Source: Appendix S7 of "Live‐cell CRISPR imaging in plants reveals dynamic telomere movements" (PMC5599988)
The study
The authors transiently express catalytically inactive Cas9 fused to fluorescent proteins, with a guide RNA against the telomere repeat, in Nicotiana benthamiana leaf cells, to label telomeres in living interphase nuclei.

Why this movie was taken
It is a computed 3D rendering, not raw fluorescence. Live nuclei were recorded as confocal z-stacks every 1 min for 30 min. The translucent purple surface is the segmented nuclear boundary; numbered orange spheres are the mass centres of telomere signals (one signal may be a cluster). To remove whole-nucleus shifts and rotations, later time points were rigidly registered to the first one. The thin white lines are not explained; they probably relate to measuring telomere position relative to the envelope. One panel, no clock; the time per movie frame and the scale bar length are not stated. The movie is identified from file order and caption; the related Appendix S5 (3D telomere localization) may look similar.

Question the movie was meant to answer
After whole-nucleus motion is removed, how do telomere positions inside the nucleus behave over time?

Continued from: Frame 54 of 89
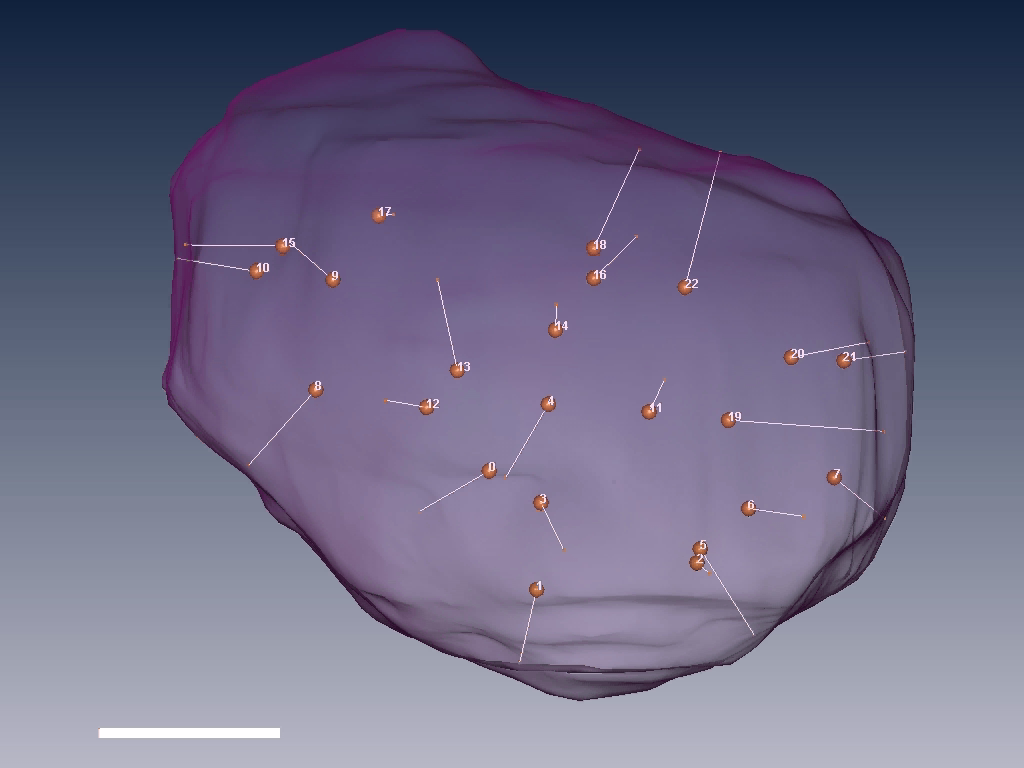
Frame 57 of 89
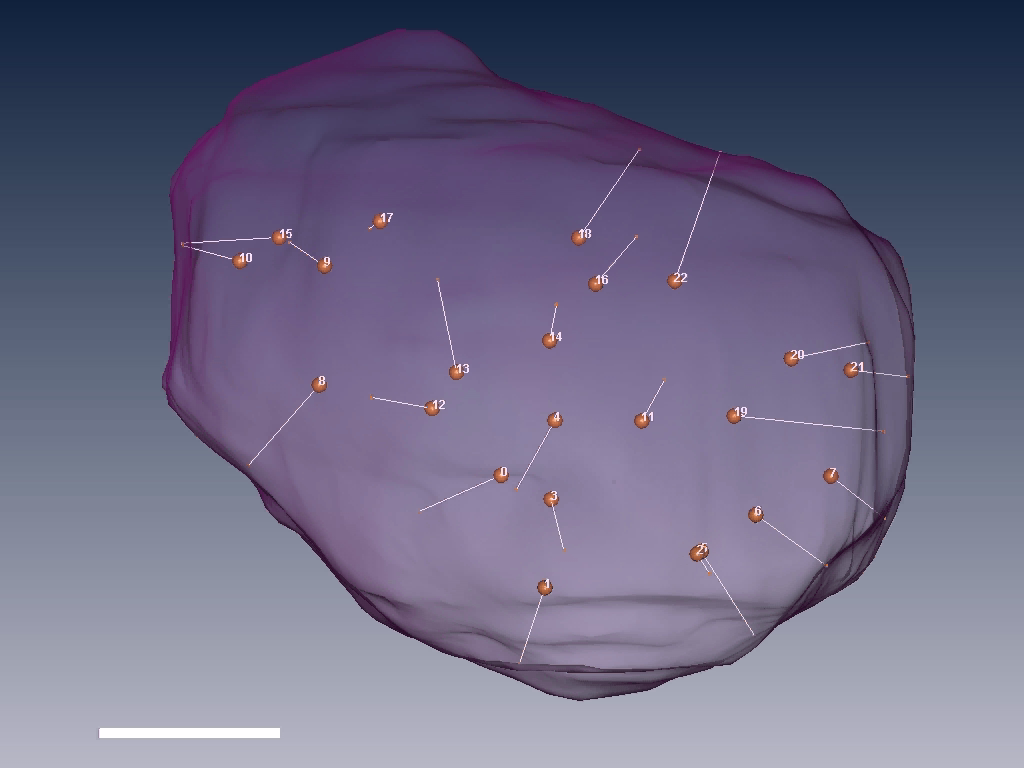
The telomeres carry the earlier shear-like strain a little further in one step, probably one minute. Signals 18 and 22 continue along one long side toward the end where 10 lies, while 0, 1 and 3, on the other side, move the opposite way. In-plane rotation would not carry 9, 10 and 15 at one end, or 21 at the other, the way they go, so uneven nuclear deformation or internal chromatin strain still fits better.

Motion is locally coherent in places: 9, 10 and 15 move outward together, and 4, 11 and 14 share a shift across the nucleus. Such patches may reflect mechanically connected chromatin. Yet 18 pulls away from 16, widening their projected gap by about two thirds, so chromatin there is not moving as one block.

Signal 2 moves to overlap a nearly still 5, which may still lie at another depth. The lines from 6 and 12 lengthen and find new envelope points, perhaps because both also moved in depth. All 23 remain confined, with steps below 3% of the nucleus's length.

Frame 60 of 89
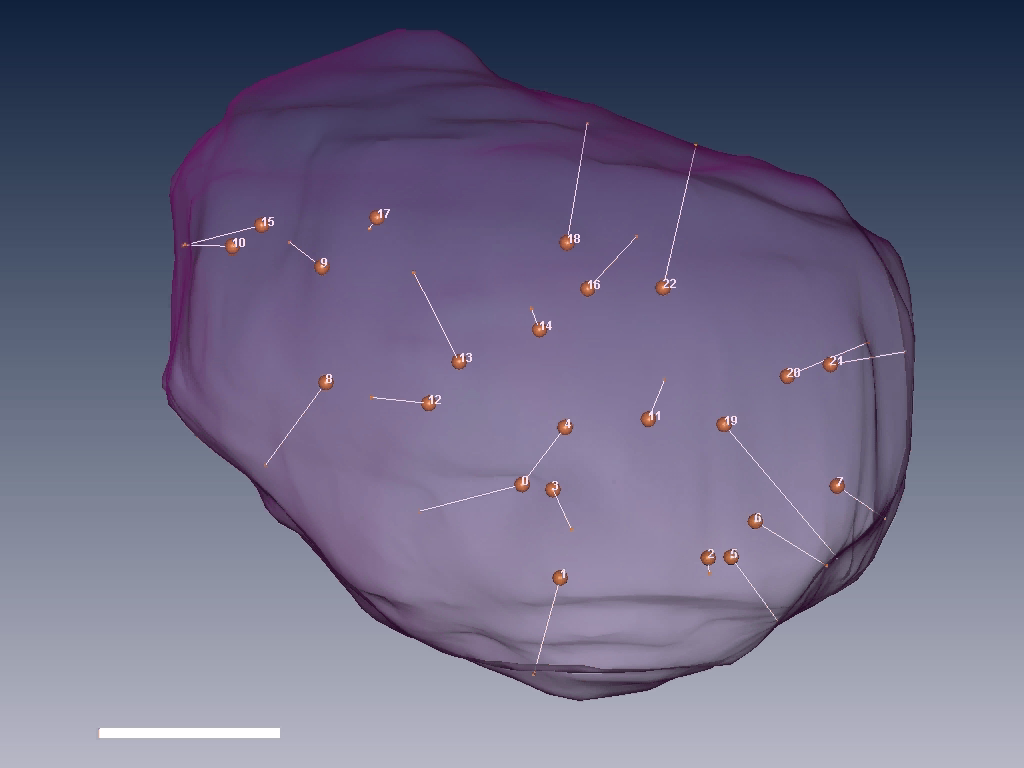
The chromatin strains a third time in probably one one-minute step, stretching along one diagonal of the nucleus by about 5% and drawing in across it by about 8%. Signals 10 and 15 move outward at one end while 0, 2, 4, 5 and 7 move toward the opposite corner. From the flanks, 16, 18, 21 and 22 come inward on one side and 1, 3 and 8 on the other. Because the last steps add up, the telomere set is now about 20% longer along this diagonal and 16% narrower across it than at the start, with its projected area almost unchanged. That is a shear of the whole set rather than a swelling. A changing nuclear shape, or strain within its chromatin, probably underlies it, although the fixed surface cannot show which.

Signals 16, 18 and 22 shift nearly together, so the earlier 16–18 separation did not continue. Local motion remains: 0 nearly halves its gap to 3, and 5 steps about 4% of the nucleus's length, the largest step yet, separating clearly from 2 and showing their overlap was not fusion. All 23 signals persist within their neighbourhoods.

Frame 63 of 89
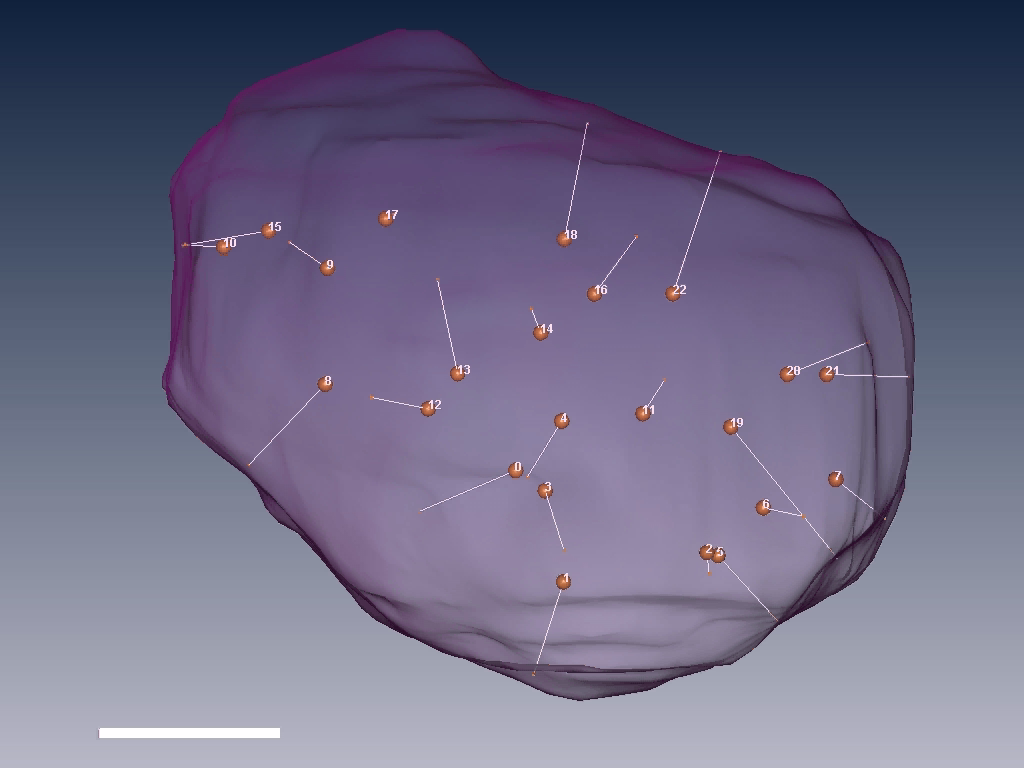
The chromatin partly gives back its last diagonal stretch in one step, probably one minute, so that strain looks reversible. Signals 0, 2, 4, 5 and 7 retreat from the corner they had moved toward, while 16 and 22 swing back away from the end where 10 lies. The recovery is uneven: 15 moves inward but 10 continues outward, widening their projected gap by nearly a third. Residual rotation fits poorly, because 12, 13 and 15 go against the direction it would require. Changing nuclear shape or local chromatin forces remain likelier.

Neighbours again part or converge independently. Signals 16 and 18 separate by about a quarter, 2 and 5 nearly halve their gap, and 21 shifts beside a nearly still 20. The line from 17 vanishes in projection, so its nearest envelope probably now lies directly above or below it. The largest shifts, by 0 and 6, are about 2% of the nucleus's length, and all 23 signals remain confined.

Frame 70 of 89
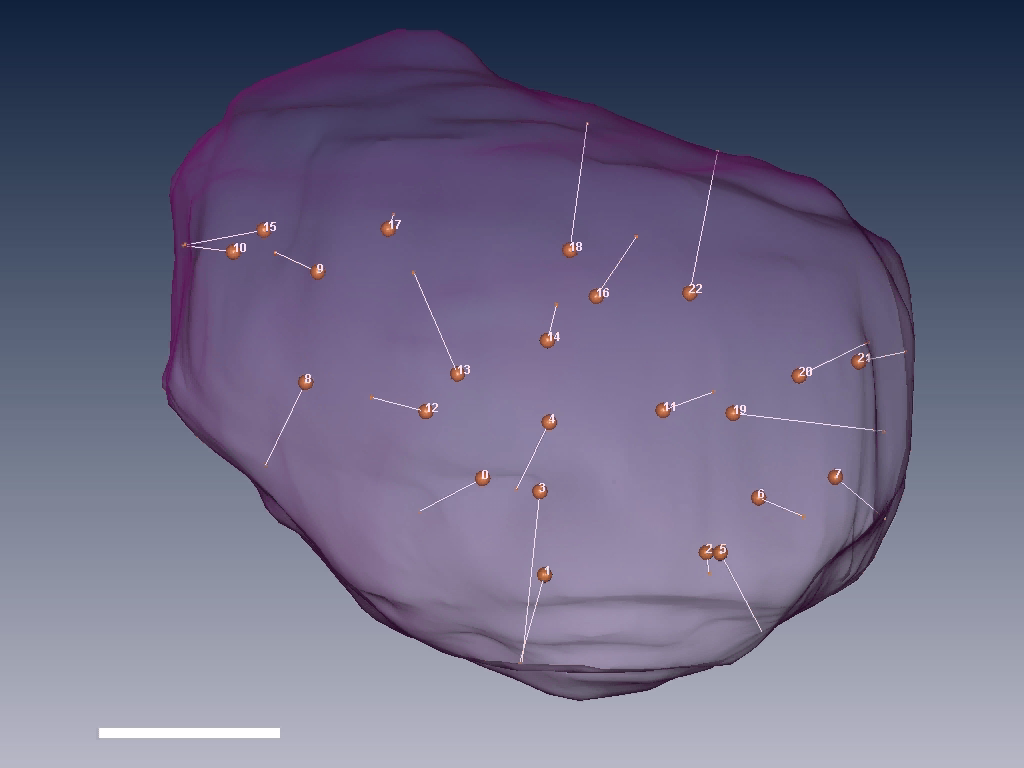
The chromatin unwinds much of its diagonal stretch over probably two one-minute steps, so that strain was largely reversible. Signals 0, 1, 4, 8 and 9 shift toward the end near 10, while 11, 20, 21 and 22 shift toward the opposite end; 17, 18, 6 and 19 move inward. Signals 0, 1, 21 and 22 are thus reversing their moves in the last big stretch. The set now lengthens by about 8% along the other diagonal and narrows by about 4% across it. Seen from the start it remains distorted, because its length along the nucleus is still about 10% greater. Recovering nuclear shape or internal elasticity fits this, but 10 moves inward and 7 ends where it was, so local forces also matter.

Signal 0 continues its earlier retreat evenly through both steps, whereas 21 moves mostly in the second. Each nets just over 4% of the nucleus's length, so confinement allows short persistent runs. The 0–3 and 20–21 gaps widen by over half. Signals 2 and 5 separate, then close again.

The lines from 3 and 13 find new envelope points with little or no projected movement, suggesting motion in depth. All 23 signals persist.

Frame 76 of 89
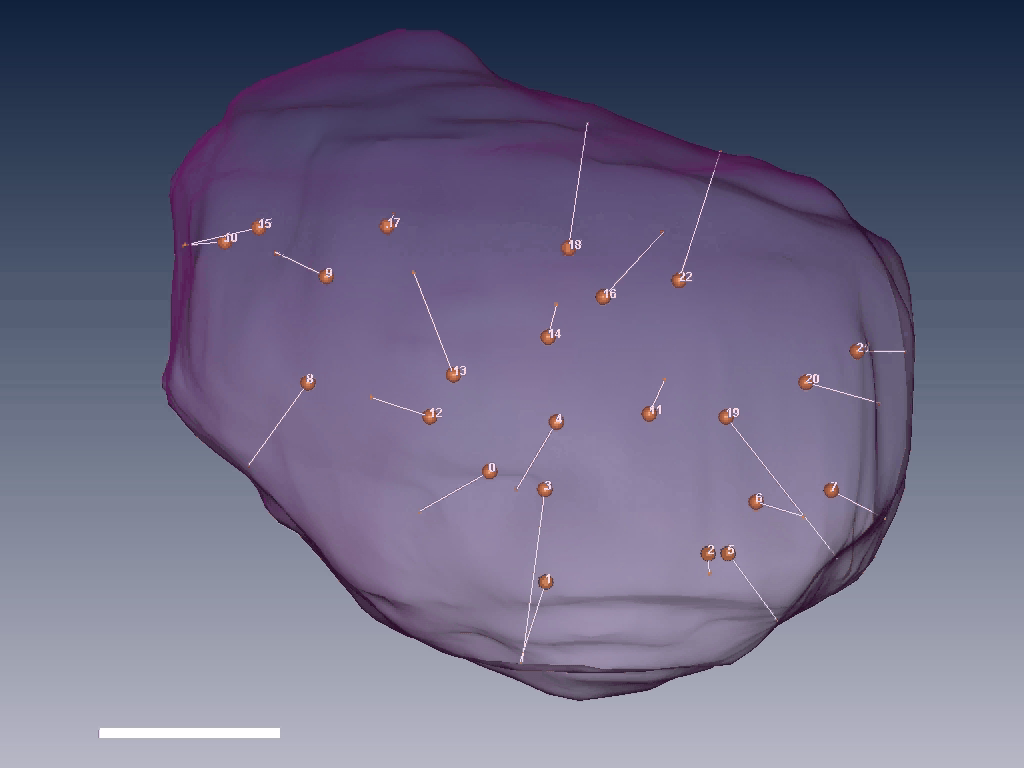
The telomeres move mostly one by one over probably two one-minute steps, a quiet spell in which no shared strain stands out and only about a quarter of the last shift is given back. Signals 0, 4 and 9 come back from the end near 10, while 11 and 22 return from the opposite side, narrowing the projected 4–11 gap by nearly a fifth. Signal 0 moves back in the first step, 4 and 9 mostly in the second, so the relaxation is staggered. Signal 20 continues outward, and 10 and 15 move outward as nearby 9 moves inward, widening the 9–10 gap by about a quarter. The telomere set stays as long as before, so these are probably local fluctuations of chromatin rather than a recoil of the nucleus.

Signals 16, 18 and 22 first shift together toward their nearby long side; 16 and 18 then fall back, but 22 does not, so their coupling is brief. Signals 2 and 5 separate slightly. Line 19 finds another envelope point after little movement, again suggesting near-equidistance. Net shifts stay near 2% of the nucleus's length or below, and all 23 signals remain confined.

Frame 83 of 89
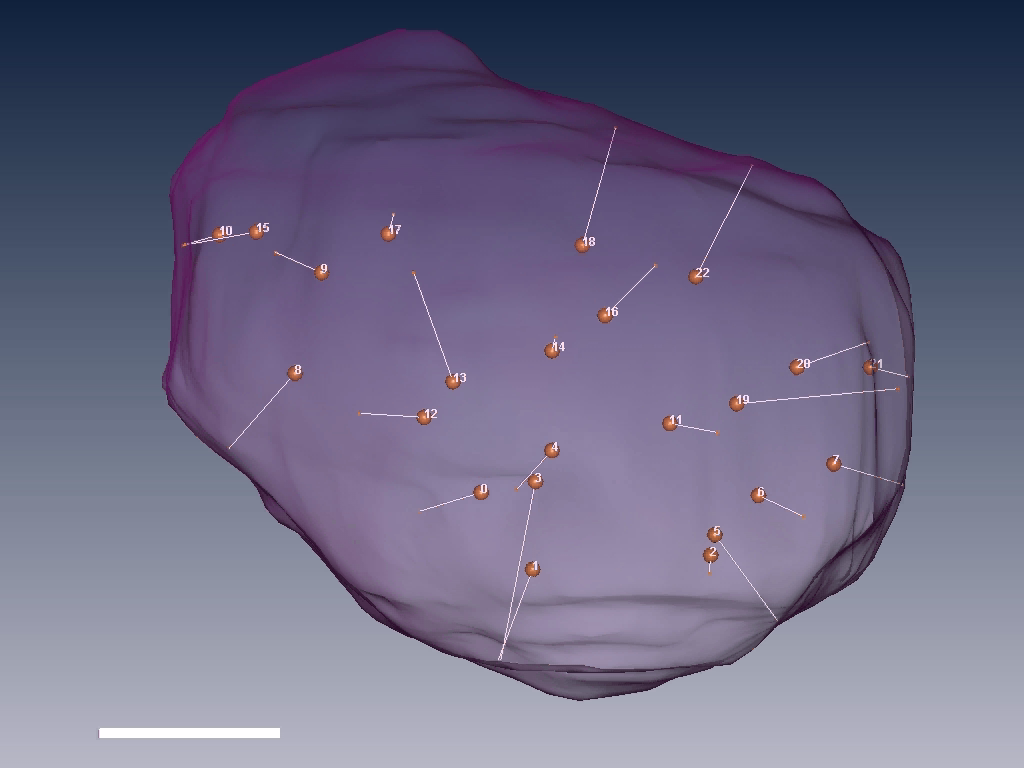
The chromatin shears again, mainly in the second of probably two one-minute steps. Signals 11, 18, 21 and 22 move toward one end while 0, 1 and 8 move the other way, and the projected 4–11 gap widens by about 30%, more than undoing its earlier narrowing. In that second step the set stretches by about 5% obliquely and narrows by about 7% across that direction, much as in the recent reversal, which takes it farther from the big diagonal distortion. Its length along the nucleus's own long axis hardly changes. Uneven nuclear deformation or internal chromatin strain remains likely, and 6, 7 and 19 show local motion on top of it.

Local compression accompanies the shear: 4 moves toward 3 in both steps, halving their gap, while 7 and 21 approach by about a quarter. Signals 20 and 21 first draw closer, then 21 moves away, and 16 leaves 18 and 22, so coupling between neighbours is again temporary. Signal 5 reverses and passes a nearly still 2, stepping about 4% of the nucleus's length. All 23 signals persist, and even the larger excursions stay local, as expected for tethered telomeres.

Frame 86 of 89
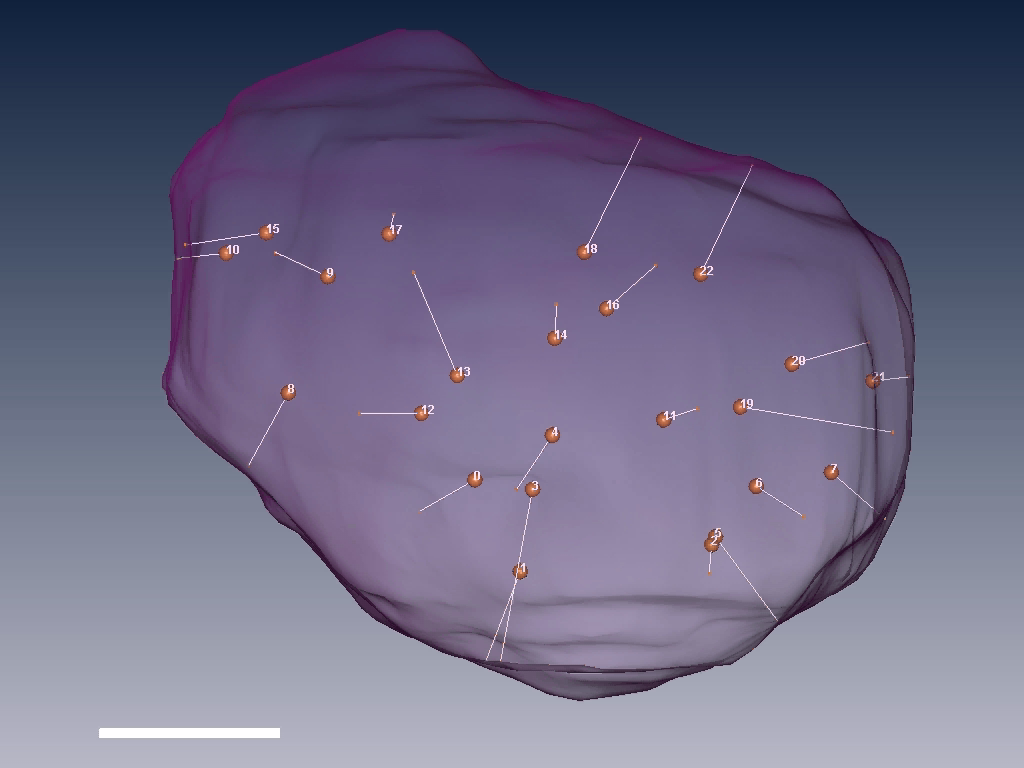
The chromatin takes on a bend-like strain across the short axis in probably one one-minute step. Midway along the nucleus, 0, 4, 13, 14 and 16 shift toward the long side near 22, while 8 and 10 at one end and 7 and 21 at the other shift toward the opposite long side. Rotation would send the two ends opposite ways, and drift would carry the middle with them. Slight bending of the nucleus, or internal chromatin strain, fits better, though 9 and 15 near one end do not take part clearly.

The previous shear mostly persists, with the 4–11 gap narrowing by under a tenth. Its local compression does not: 4 and 3 separate by about two thirds, whereas 18 and 16 close by nearly a fifth. Signal 2 moves to overlap a nearly still 5, as it has before without fusing.

The largest steps, by 8 and 10, are about 2.5% of the nucleus's length. All 23 signals persist, still confined late in the recording.

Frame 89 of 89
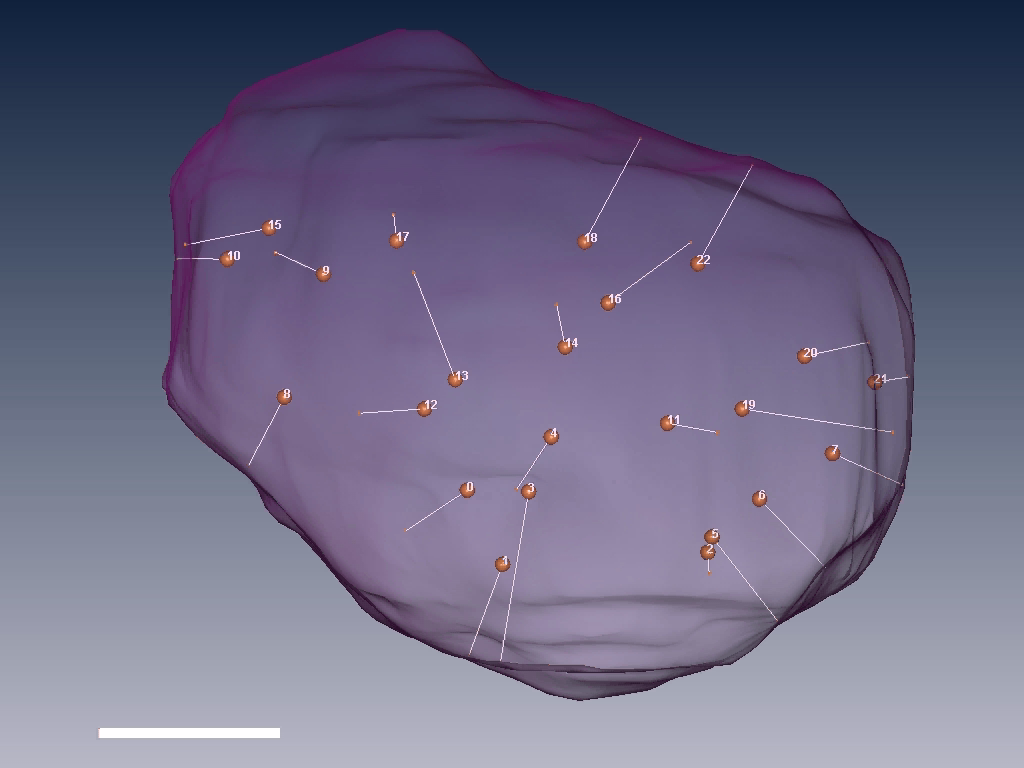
The telomeres spread a little across the nucleus's short axis in probably one last one-minute step, while the bend-like strain largely stays. Signals 18, 20 and 22 move toward one long side and 0, 2 and 6 toward the other, widening the set by about 4 to 5% and bringing it back to its starting width. Of the bend, 0, 13 and 14 reverse and 7 swings back, but 16 keeps its earlier direction and 8 and 10 continue theirs, so over nine tenths of the pattern remains. Local forces act too, since neighbours 6 and 7 move oppositely, and 1 and 0 close their gap by about a fifth while 3 hardly moves. Signals 2 and 5 separate again. The lines from 16 and 11 lengthen despite small projected shifts, suggesting motion in depth.

The largest steps, by 1 and 7, are about 2.5% of the nucleus's length. Over the recording, all 23 signals stay in their neighbourhoods, with no visible fusion or long-range relocation. These telomeres look tethered yet mobile, with brief, patchy correlations probably reflecting connected chromatin and slight nuclear deformation, though raw fluorescence and envelope movement are not shown.

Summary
Telomeres end long chromatin fibres, so polymer connections and any nuclear contacts limit their travel, while thermal and ATP-dependent forces probably keep them moving. dCas9 marks them without cutting in this nucleus. The positions update 28 times, so the 89 frames probably span 29 one-minute stacks.

At the start, 23 signals lie scattered, with no Rabl-like polarity. They jiggle locally and often reverse. Shared strain joins in: an outward spread near 5 min that mostly lasts and recurs near 8 min, a shear near 11 min that relaxes over the next several minutes, and then a diagonal stretch that builds from about 16 min. It peaks near 19 min, when the set is about 20% longer along one diagonal and 16% narrower across it than at the start. Much of this unwinds by 22 min. A quiet spell, another shear near 26 min and a bend-like shift near 27 min follow.

Single steps average about 1.3% of the nucleus's length. No signal ends more than about 5% from its start in projection, although some wander nearly 8% away before coming back. None visibly fuses, splits or relocates. Tethered motion on deformable chromatin fits best.

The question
Once whole-nucleus motion is removed, telomeres move locally within a largely preserved arrangement. Frames 1, 22, 60, 70 and 89 show the same neighbourhoods. Signals 1, 4 and 14 end almost where they began, yet 1 had moved about 7% away by frame 63; 7, 18 and 21 end farthest. Mean squared displacement grows more slowly than for free diffusion and levels off after about 18 min, at a typical displacement of 3 to 3.5% of the nucleus's length, as confinement predicts. Motion is partly individual and partly shared: 20 and 21 often part ways, whereas groups shift together in frames 16, 35, 60 and 83.

The movie answers this partly. A follow-up study describes fitting the telomere positions themselves (PMC7468473), and here their centre and net rotation indeed stay fixed. Common motion is therefore removed by construction, and some opposed motion between distant signals is imposed by the fit. Depth is hidden, localization error is unknown, and the fixed surface cannot separate chromatin movement from nuclear deformation. One nucleus over half an hour cannot establish long-term confinement or a mechanism.

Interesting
1. The telomere set ends about 10% longer along the nucleus's long axis and almost unchanged across it. About half of that gain comes in the first 8 min, and most of the rest between about 17 and 19 min. The much larger diagonal stretch near 19 min keeps the projected area, as a shear would. I am fairly sure of these changes but unsure of their cause. In the companion raw recording, whose relation to this nucleus is unknown, telomere spread and nuclear outline change shape together by a few percent, which favours nuclear deformation, although tilt was not removed there. Segmenting nuclear shape at every time point would test it.

2. Signals 2 and 5 stay within about 4% of the nucleus's length of each other and overlap repeatedly, yet never merge lastingly, and their steps are only weakly alike. They could share a chromatin domain, but their different presumed envelope points suggest different depths. I have low confidence in a link. Three-dimensional distances and chromosome-specific subtelomeric probes would test it.

3. Strain appears in patches and recovers unevenly. Telomeres within about a sixth of the nucleus's length of each other tend to step the same way, more than chance allows, and distant ones do not. This perhaps reflects connected chromatin pushed by the cytoskeleton or by nuclear activity. My confidence is moderate for correlation and low for cause. Spatial correlation of 3D tracks, with fixed-nucleus controls, actin disruption and ATP depletion, would separate these.

